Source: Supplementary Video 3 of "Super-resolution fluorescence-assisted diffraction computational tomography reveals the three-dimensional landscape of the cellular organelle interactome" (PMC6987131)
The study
The authors build a microscope that alternates label-free 3D optical diffraction tomography (ODT), which maps refractive index, with 2D super-resolution fluorescence imaging (Hessian structured illumination microscopy, SIM), and use it on living cultured cells.

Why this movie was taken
It is one of a set in which one fluorescent organelle marker at a time is compared with the label-free image of the same cell. A live, resting COS-7 cell expresses KDEL-EGFP, a marker of the endoplasmic reticulum (ER). Left: KDEL-EGFP by SIM (grey). Middle: ODT, brighter meaning higher refractive index (printed scale, Δn -0.013 to 0.027). Right: overlay, KDEL-EGFP in red on ODT in grey. The printed clock (apparently min:s) reads 00:00 in the first frame and 08:15 in the last; the supplement's timings suggest about 5 s per cycle. The movie opens with a wide view (scale bar 5 µm) and ends with an enlarged view (1 µm); whether the clock restarts between them is not known.

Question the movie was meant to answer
How does the KDEL-EGFP signal compare with what is visible in the label-free image, in position and over time?

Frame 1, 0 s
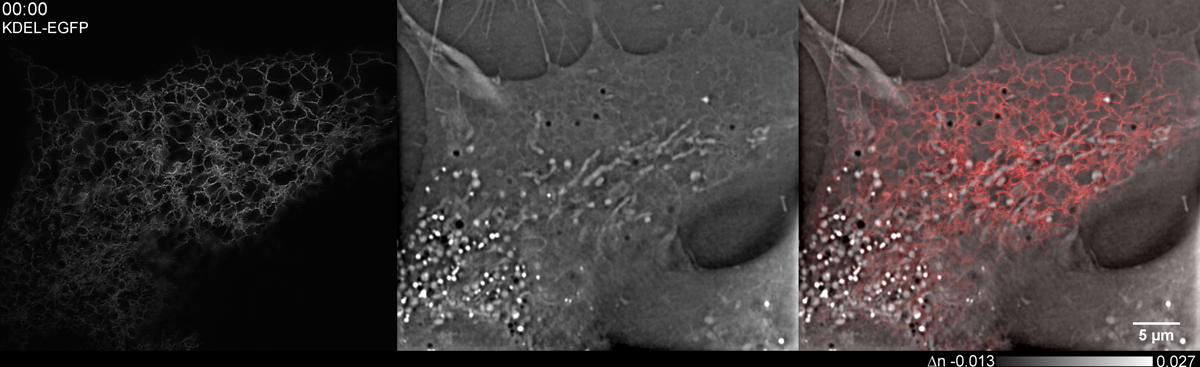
The endoplasmic reticulum of this COS-7 cell is spread as a continuous network of tubules joined at three-way junctions, the form expected in thin, resting cytoplasm. KDEL-EGFP reports the ER lumen, because the KDEL signal lets cells retrieve escaped proteins from the Golgi. In other work, reticulon-type proteins curve the tubules, atlastins fuse them, and microtubules and their motors extend and slide them.

Here the meshes are open polygons toward the cell margin and tighter further in, and the network stops short of the outermost edge, where fine fibres span the gap to the cell-free area. The marker dims over the granule-rich region, probably because the cell is thicker there and much of its ER lies outside the SIM plane. It ends altogether where label-free cytoplasm continues, probably a neighbour not expressing the construct.

Refractive index shows the other organelles: elongated, probable mitochondria threaded among the ER tubules, dense granules that are likely lipid droplets or lysosomes, and a few low-index, vacuole-like bodies. The ER itself gives only a faint lacework in the thin periphery, presumably because narrow tubules differ little from cytosol. The experiment asks whether that lacework matches KDEL-EGFP, and whether the two remodel together.

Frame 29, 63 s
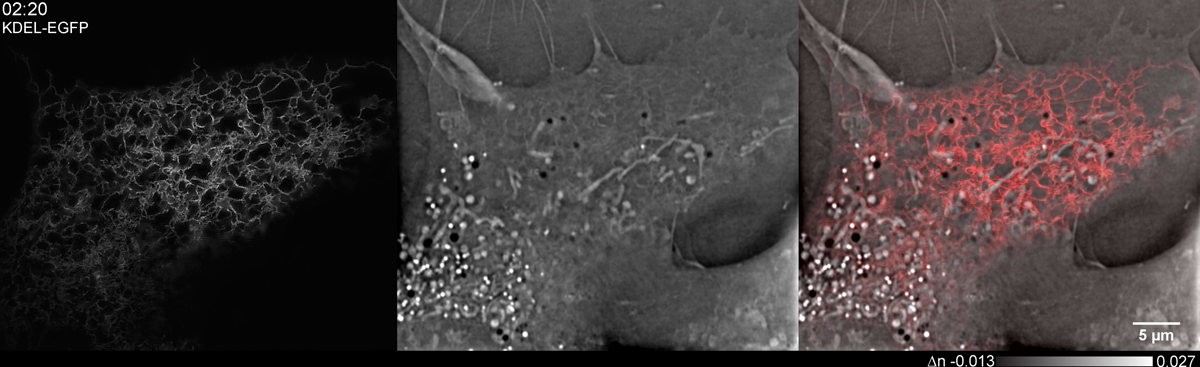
The ER rebuilds its meshwork continuously while remaining one connected network. Over the 2 min 20 s on the clock, KDEL-EGFP polygons near the margin open, close and change shape so fast that few can be followed across successive views about 20 s apart. Tubule growth, sliding junctions and fusion probably all contribute, but single events are not resolved here. No fragmentation or swelling appears, as expected for a resting cell.

The probable mitochondria rearrange alongside it: a loose bundle of rods gives way to one long thread, which by 02:20 curves into a hook at its outer end. Rods may have fused or merely aligned. The vacuole-like bodies shift through the meshes and lack KDEL-EGFP, so they are probably not dilated ER. Microtubule motors could drive all three movements.

The cell margin draws back beside and beyond the thick fold, and the outer limit of the ER retreats with it by up to about 1 µm. The label-free lacework, although faint, already follows the ER: in the thin outer cytoplasm its fine texture agrees with KDEL-EGFP (correlation about 0.5 once dense and low-index bodies are excluded), and much less with KDEL-EGFP from 10 to 20 s earlier or later. The two images therefore change together.

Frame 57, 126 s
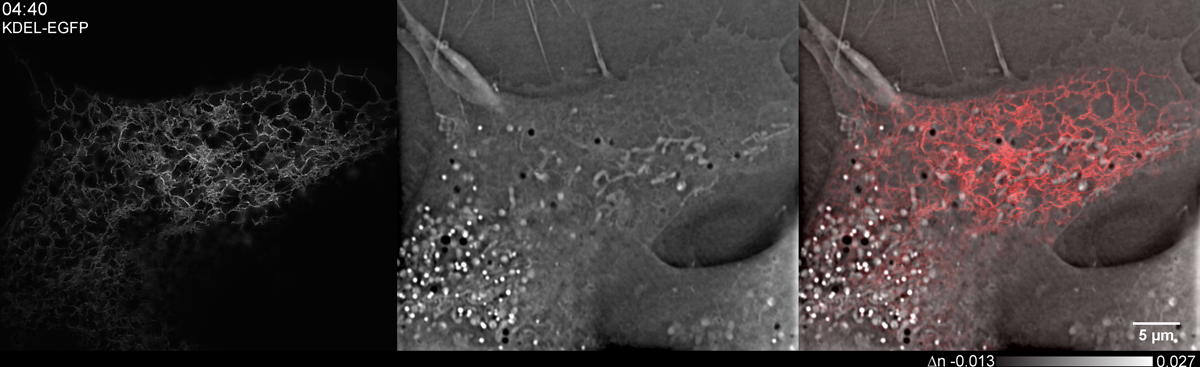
The ER keeps remodelling, but its outer limit now retreats with the cell edge and part of it condenses. From 02:20 to 04:40 the cell margin beyond the thick fold pulls back: the scallops held by spanning fibres merge into one smooth arc, and the ER front follows it inward by about 3 µm at most and about 1 µm on either side. This is probably retraction of a thin lamella whose attachments gave way.

Over the same period, from 02:45, KDEL-EGFP gathers into a dense patch in the middle of the network that changes shape yet lasts to 04:40, while polygons toward the far end of the margin stay open. The patch is probably closely packed tubules, or a small sheet; fast super-resolution work in other cells showed that many apparent peripheral sheets are tight tubular matrices. No compact dense body marks the patch in the label-free image, although the faint texture there still partly follows the tubules.

The long mitochondrial thread does not last: it loosens into parallel strands, then into shorter rods, some curled, one nearly a ring by 04:40. This makes transient alignment more likely than lasting fusion, although fission or parts leaving the focal plane could look the same. The cell-free gap lengthens by about 1.5 µm at its pointed end.

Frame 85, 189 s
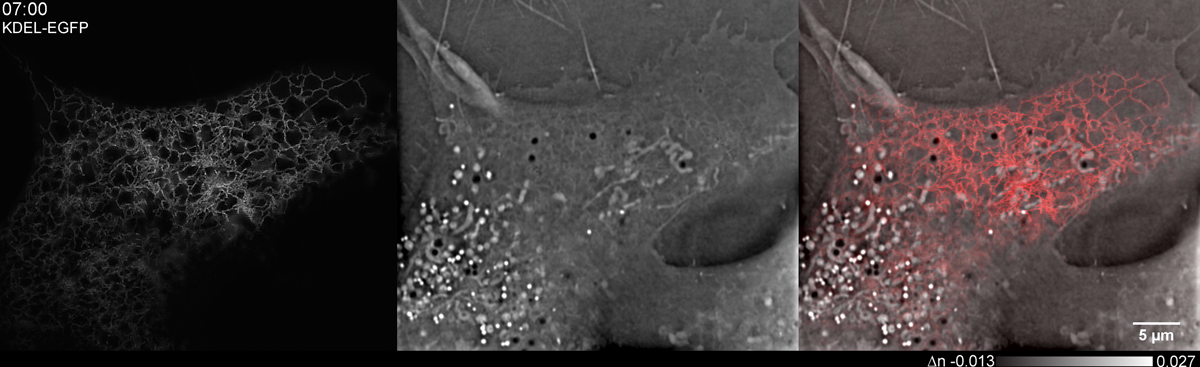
The ER's crowded area proves to be a shifting arrangement of tubules. The dense KDEL-EGFP patch is tightest at 04:40 and then loosens gradually, and by about 06:00 to 07:00 the closest packing lies some 2.5 µm deeper, around the probable mitochondria. Tubules rearranging locally explain this better than a stable sheet, although ER moving through the SIM plane could contribute. The outer limit of the ER meanwhile recedes about another micrometre as the cell margin keeps drawing back.

The probable mitochondria regroup as well: curled rods line up into long parallel strands by 05:25 to 05:50, one hooks over at its outer end, and by 07:00 they form a looser, looped cluster. This return to thread form supports reversible alignment. ER strands often run beside them, perhaps sharing microtubule tracks or membrane contacts, but overlap at this scale cannot show tethering.

Several vacuole-like bodies persist from 05:50 to 07:00, shifting only about a micrometre or less, mostly within openings of the changing meshwork. Dense granules also spread toward the thick fold, and the outer margin becomes more serrated as some spanning fibres disappear.

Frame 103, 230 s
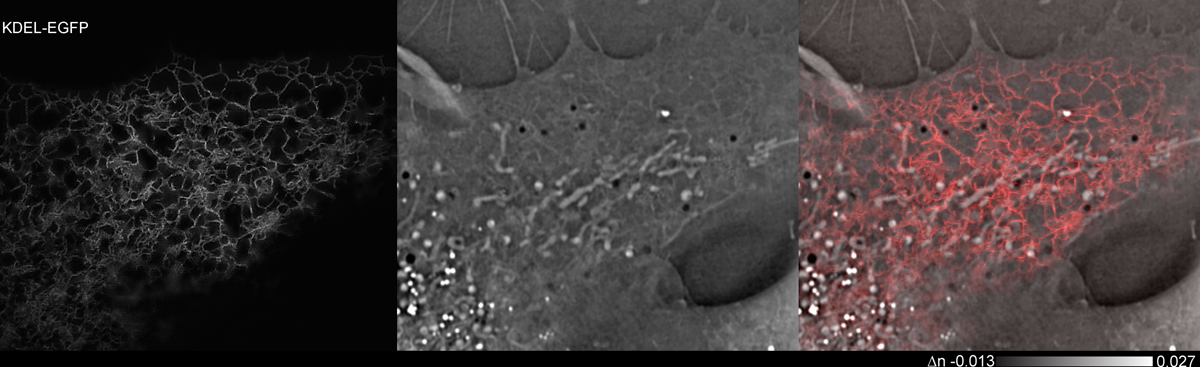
The ER keeps reshaping its polygons to 08:15 while staying one network. Its crowded regions shift and even out within tens of seconds, again favouring mobile tubules over a lasting sheet. The probable mitochondria move more slowly: one curled rod keeps its loop from about 07:15 to 08:15, with KDEL-EGFP tubules passing within or over it, while straighter neighbours rearrange. The curl is probably a bent rod, not a stress response, since the ER and other mitochondria show no swelling or general fragmentation. The cell margin and the gap's pointed end hardly move.

The last view has no clock and should not be read as the next moment. The scalloped margin with its spanning fibres, the blunter gap and the loose bundle of rods have all returned together, resembling the opening state. The movie has therefore probably gone back to an early time point to introduce the enlargement, so these differences are not regrowth.

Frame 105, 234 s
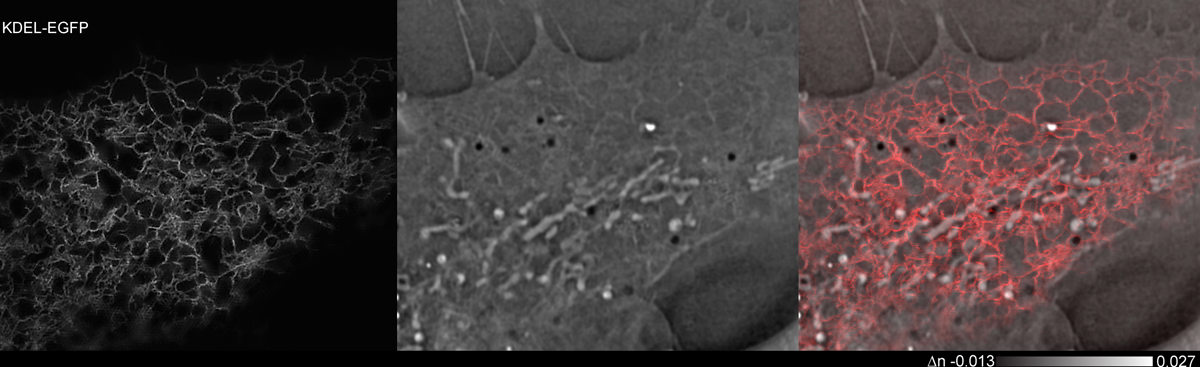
The ER does not visibly remodel here. Its polygons, the probable mitochondria and the vacuole-like bodies all keep the same arrangement relative to one another while the view enlarges. In the running sequence the mesh changed within tens of seconds, so this is almost certainly one held time point being magnified. That fits the earlier reading that the movie returned to an early state, and the apparent displacement of the cell margin and gap is not cell movement.

The enlargement does help the comparison. In the thin cytoplasm near the margin, around the single very dense granule, several faint label-free polygon edges coincide with KDEL-EGFP tubules, so at least part of that lacework is probably ER. The match is much harder to see deeper in the cell, where mitochondria dominate the refractive-index contrast, and beside the gap, where tightly packed KDEL-EGFP tubules have no equally distinct label-free counterpart. Crowded tubules probably blur into one another there rather than lacking refractive-index contrast altogether, because the weak texture between the dense bodies still partly follows them.

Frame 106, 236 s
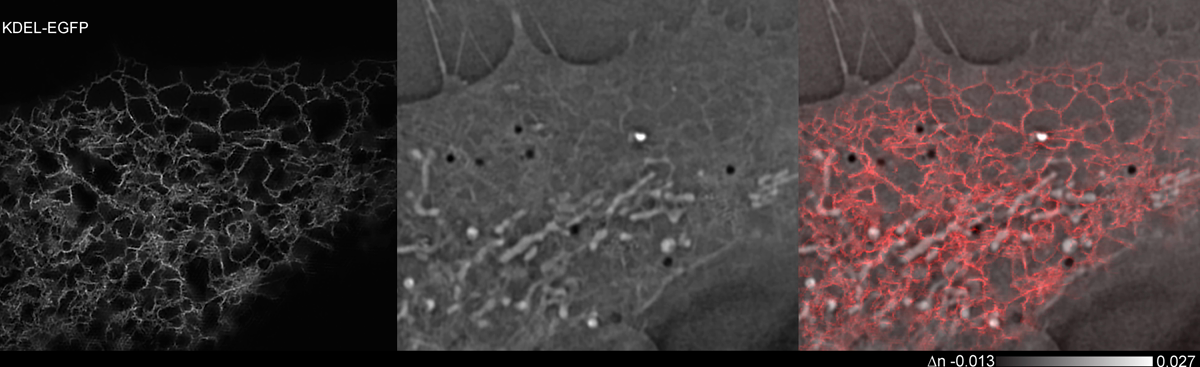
The ER again shows no remodelling: each polygon, rod and vacuole-like body keeps its place relative to its neighbours while the magnification rises, so this is still one held moment and says nothing about speed.

The larger view refines how the ER sits among its neighbours. KDEL-EGFP tubules run along the flanks of several probable mitochondria and cross others, and some loop around rounded bodies of moderate refractive index, leaving their interiors mostly unlabelled. The ER probably weaves around these organelles, and in other cells such closeness often includes membrane contacts, but a 2D fluorescence image cannot separate contact from tubules passing above or below.

One earlier statement needs qualifying: a short KDEL-EGFP strand overlies the vacuole-like body among the mitochondria, so not all of these bodies are free of signal. Because the marker does not fill it, a crossing tubule is likelier than a dilated ER lumen.

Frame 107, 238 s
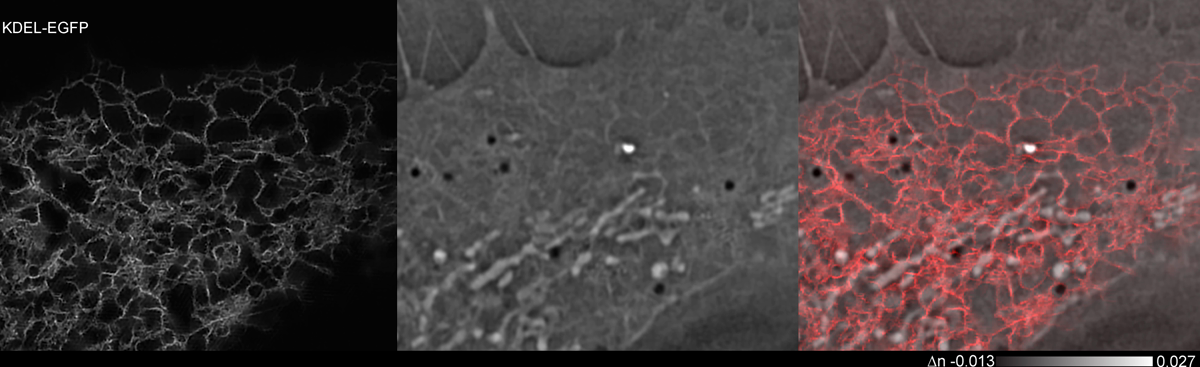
The ER shows no remodelling here either: the same polygons, probable mitochondria and vacuole-like bodies keep their places relative to one another as the held moment enlarges further, so nothing can be said about speed.

The closer view separates two kinds of opening in the ER. Some loops of KDEL-EGFP surround a rounded body of moderate refractive index, so an organelle probably occupies that space. Other openings, including the large one near the gap, hold only fairly even label-free cytoplasm, so tubule tension and junction placement could set their shape without an organelle filling them.

Between the mitochondria and beside the gap, KDEL-EGFP resolves into fine, closely spaced strands over a haze. This fits the packed-tubule reading, but out-of-focus ER or SIM reconstruction patterning could add to it, so small sheets remain possible.

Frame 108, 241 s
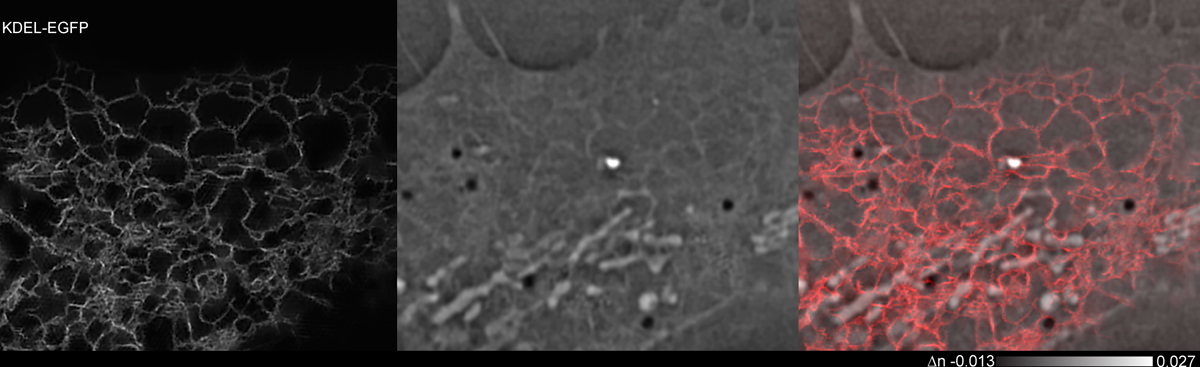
The ER again shows no remodelling: the tubules keep the same junctions, and the strand over the vacuole-like body and the neighbouring probable mitochondria hold their places as the view enlarges. This is still the one held moment, so it says nothing about rates.

The ER tubules near the margin converge close to the very dense granule, with KDEL-EGFP strands passing beside it. If the granule is a lipid droplet, that would fit the ER's role in making droplets and, in other cells, staying attached to them. A lysosome would also be expected to lie near ER, however, and one still moment cannot show whether the two travel together.

Just outward of the granule, the faint label-free edges still follow parts of the KDEL-EGFP polygons. This supports reading that lacework as ER, at least where the cytoplasm is thin and the tubules are well separated.

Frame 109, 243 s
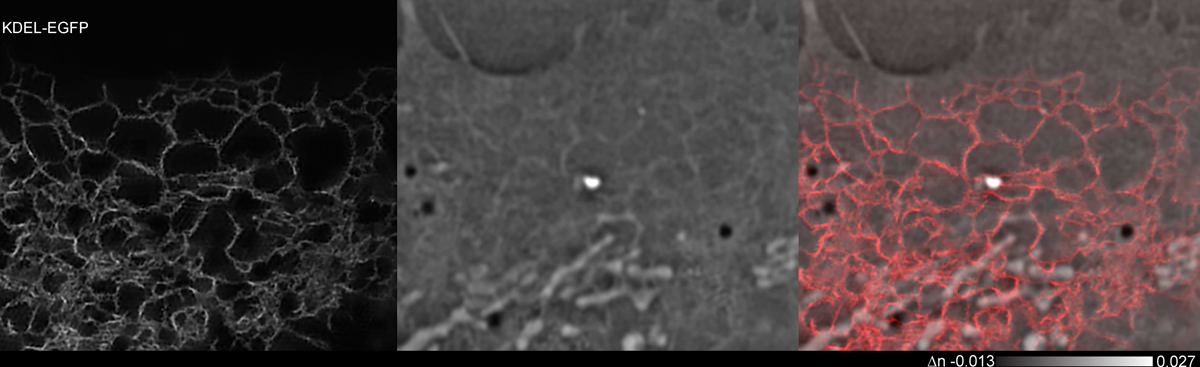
The ER once more shows no remodelling: its junctions, the hooked probable mitochondrion and the strand over the vacuole-like body all keep their relative places as the view enlarges, so this is still the held moment.

The match between label-free lacework and ER grows more convincing just outward of the very dense granule. There, faint refractive-index edges trace much of a rounded polygon and its neighbours along the same paths as KDEL-EGFP tubules. The lacework also seems to fade near the cell margin, about where KDEL-EGFP stops, which would be expected if tubules produce it. Deeper in, the label-free image still shows mainly mitochondria.

The granule lies between KDEL-EGFP strands running along both of its sides, and its interior appears unlabelled. Tubules probably skirt it, consistent with either a lipid droplet or a lysosome. Several finer strands beside it run nearly parallel; they may be bundled tubules, though SIM patterning could contribute.

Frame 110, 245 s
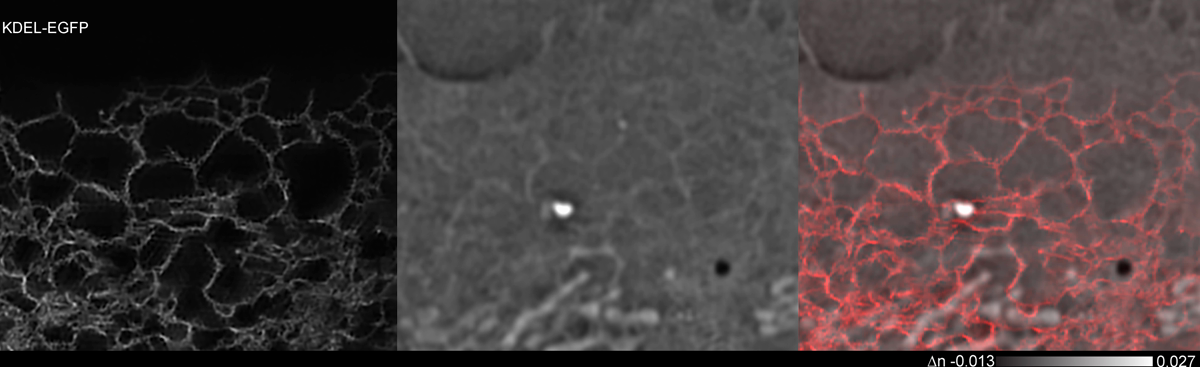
The ER again shows no remodelling: its junctions, the very dense granule and the hooked probable mitochondrion keep their relative places, so this is still the held moment, further enlarged.

The correspondence between label-free lacework and ER now extends to identifiable tubules. A faint refractive-index edge follows the KDEL-EGFP tubule curving outward from the granule, and another runs along the near wall of the large opening farther along the margin. Agreement at separate walls makes chance overlap less likely. The closely spaced strands beside the granule still lack distinct label-free partners, probably because ODT resolves less finely than SIM and the granule's strong contrast and dark surround could mask thin tubules.

The mitochondrial hook deserves more caution. A KDEL-EGFP strand lies on or beside its thinner, bent limb, so ER may follow the mitochondrion there, or part of that limb may itself be ER. One still moment cannot decide between them.

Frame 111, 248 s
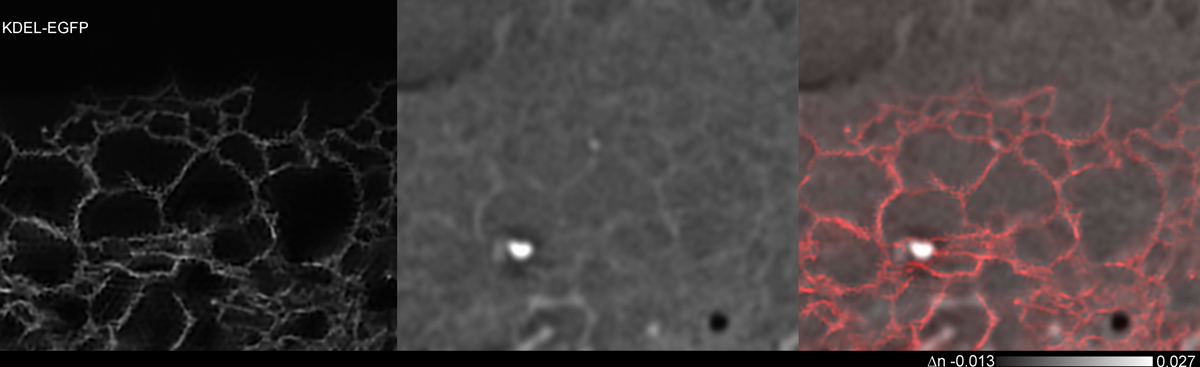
The ER again shows no remodelling: its junctions, the very dense granule and the vacuole-like body keep their relative places, so this is still the held moment, further enlarged.

The mitochondrial hook now separates into two parts. Its cross-piece has clear refractive-index contrast but little KDEL-EGFP along its middle, so that stretch is probably mitochondrion rather than ER. The thinner limb bending away from it runs along a KDEL-EGFP tubule, so it could be ER itself, or a mitochondrion with ER alongside.

Just outward of the granule, the faint label-free outline of the rounded polygon continues along its outer wall, where KDEL-EGFP is dim. That wall may be a thin tubule or one slightly outside the SIM plane. Near it, a short KDEL-EGFP strand projects from a junction into the neighbouring opening and seems to end blindly. It could be a growing or retracting tubule, but a still moment cannot show which.

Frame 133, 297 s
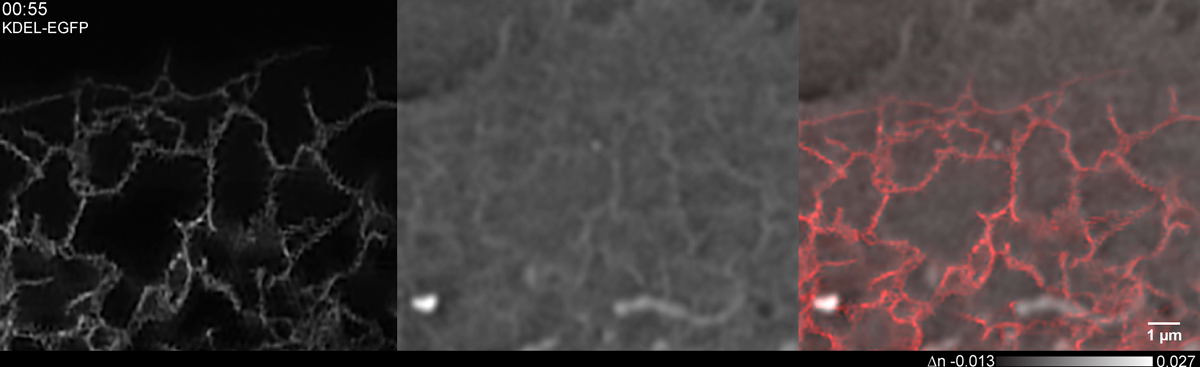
The ER is remodelling again. The restarted clock places the held moment at 00:20, confirming the return to an early time. By 00:55 few polygons survive: walls disappear to leave a large central opening, and a thin KDEL-EGFP strand reaches out along the cell margin.

Label-free lacework changes with it. By 00:55 a new refractive-index edge follows the straight tubule beside that opening, and others follow walls nearby. This agreement after rearrangement strengthens the reading of the lacework as ER.

The very dense granule moves about 3 µm from 00:00 to 00:20, runs on about 1 µm and doubles back with little net gain by 00:35, then covers nearly 3 µm more by 00:55. Such runs, reversals and slow spells suggest microtubule motor transport. The near-parallel ER strands at 00:20 lay along its first path and dispersed by 00:35, so tubules may have been drawn along or shared its track, although movement during SIM acquisition could contribute.

The mitochondrial hook also gives way to a long rod, then a curved one.

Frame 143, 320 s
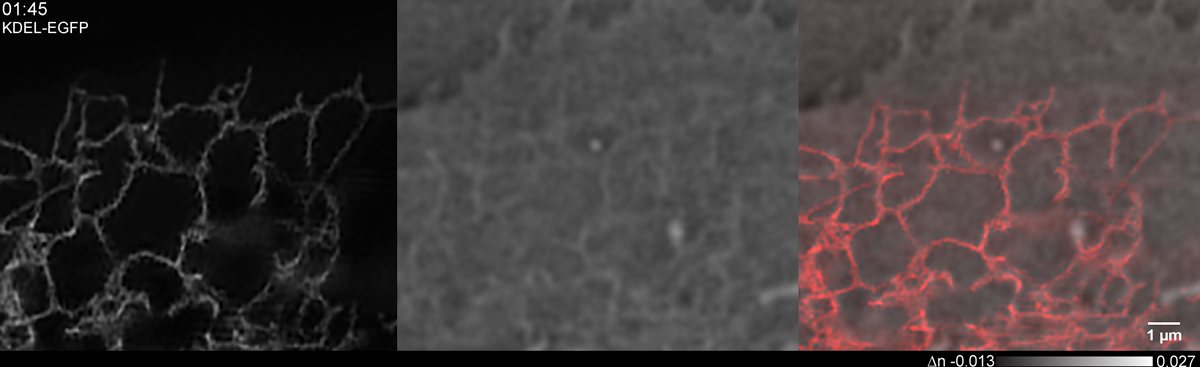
The ER shows which parts of its mesh last. One rounded polygon near the margin can be followed from 00:55 to 01:45 while its walls bend, but around it KDEL-EGFP walls come and go. By 01:30 a fine tubule spans from this polygon's inner junction to the deeper network, subdividing the space. It persists, slanting, to 01:45, so it probably grew and fused, although a tubule sliding in could look the same. The thin strand along the margin is gone by 01:05, probably retracted.

Label-free edges again follow the altered mesh: at 01:45 one traces the curved wall of the large opening.

Organelles move independently. What appears to be one moderately dense body covers over 4 µm by 01:20, then stalls, while a probable mitochondrion glides about 4 µm, mostly out of view, and the dense granule leaves by 01:10. Selective motor transport explains these separate paths and pauses better than bulk cytoplasmic flow. A tiny dense spot near the margin does not move measurably as walls shift around it; it may be fixed to the coverslip rather than an organelle, so it says little about flow.

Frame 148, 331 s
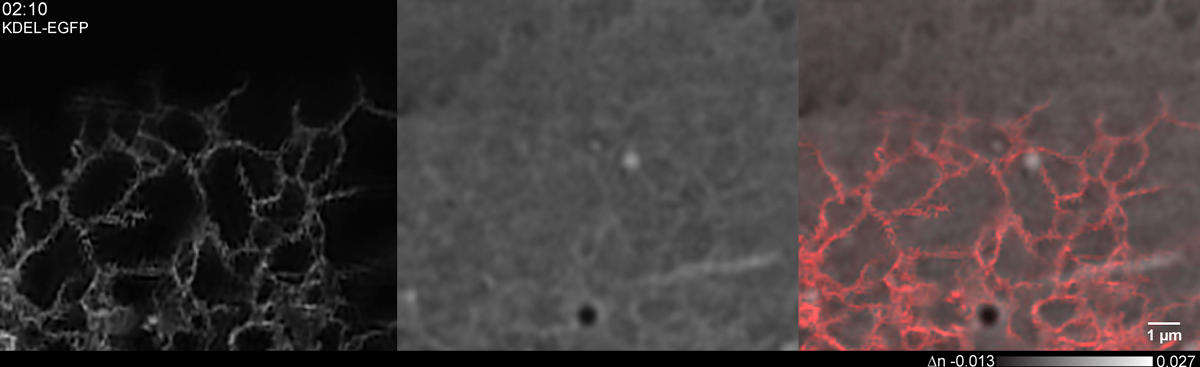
The ER tries out a new connection across its largest opening, and it does not last. At 01:55 short KDEL-EGFP strands project into the space from opposite walls; by 02:00 a blurred, bowed strand lies between them, and by 02:05 a straight, taut tubule spans it. At 02:10 only a frayed stub remains on one side. Tubule growth and fusion, then detachment and retraction, would explain this order, though a tubule sliding or leaving the SIM plane could contribute. The feathered strands are probably tubules moving during SIM acquisition. The brief bridge has no distinct label-free partner, so ODT can miss such short-lived tubules.

Organelles again move separately. The moderately dense body leaves its stall, runs about 2 µm toward the margin by 01:55, then lingers near an ER junction. A probable mitochondrion extends about 4 µm into view between 01:55 and 02:00. A low-index vacuole-like body, faint at 01:45, travels about 3 µm by 02:10 and darkens on the way; it is probably the one seen fading in and out of focus since the enlargement began, not a new vacuole.

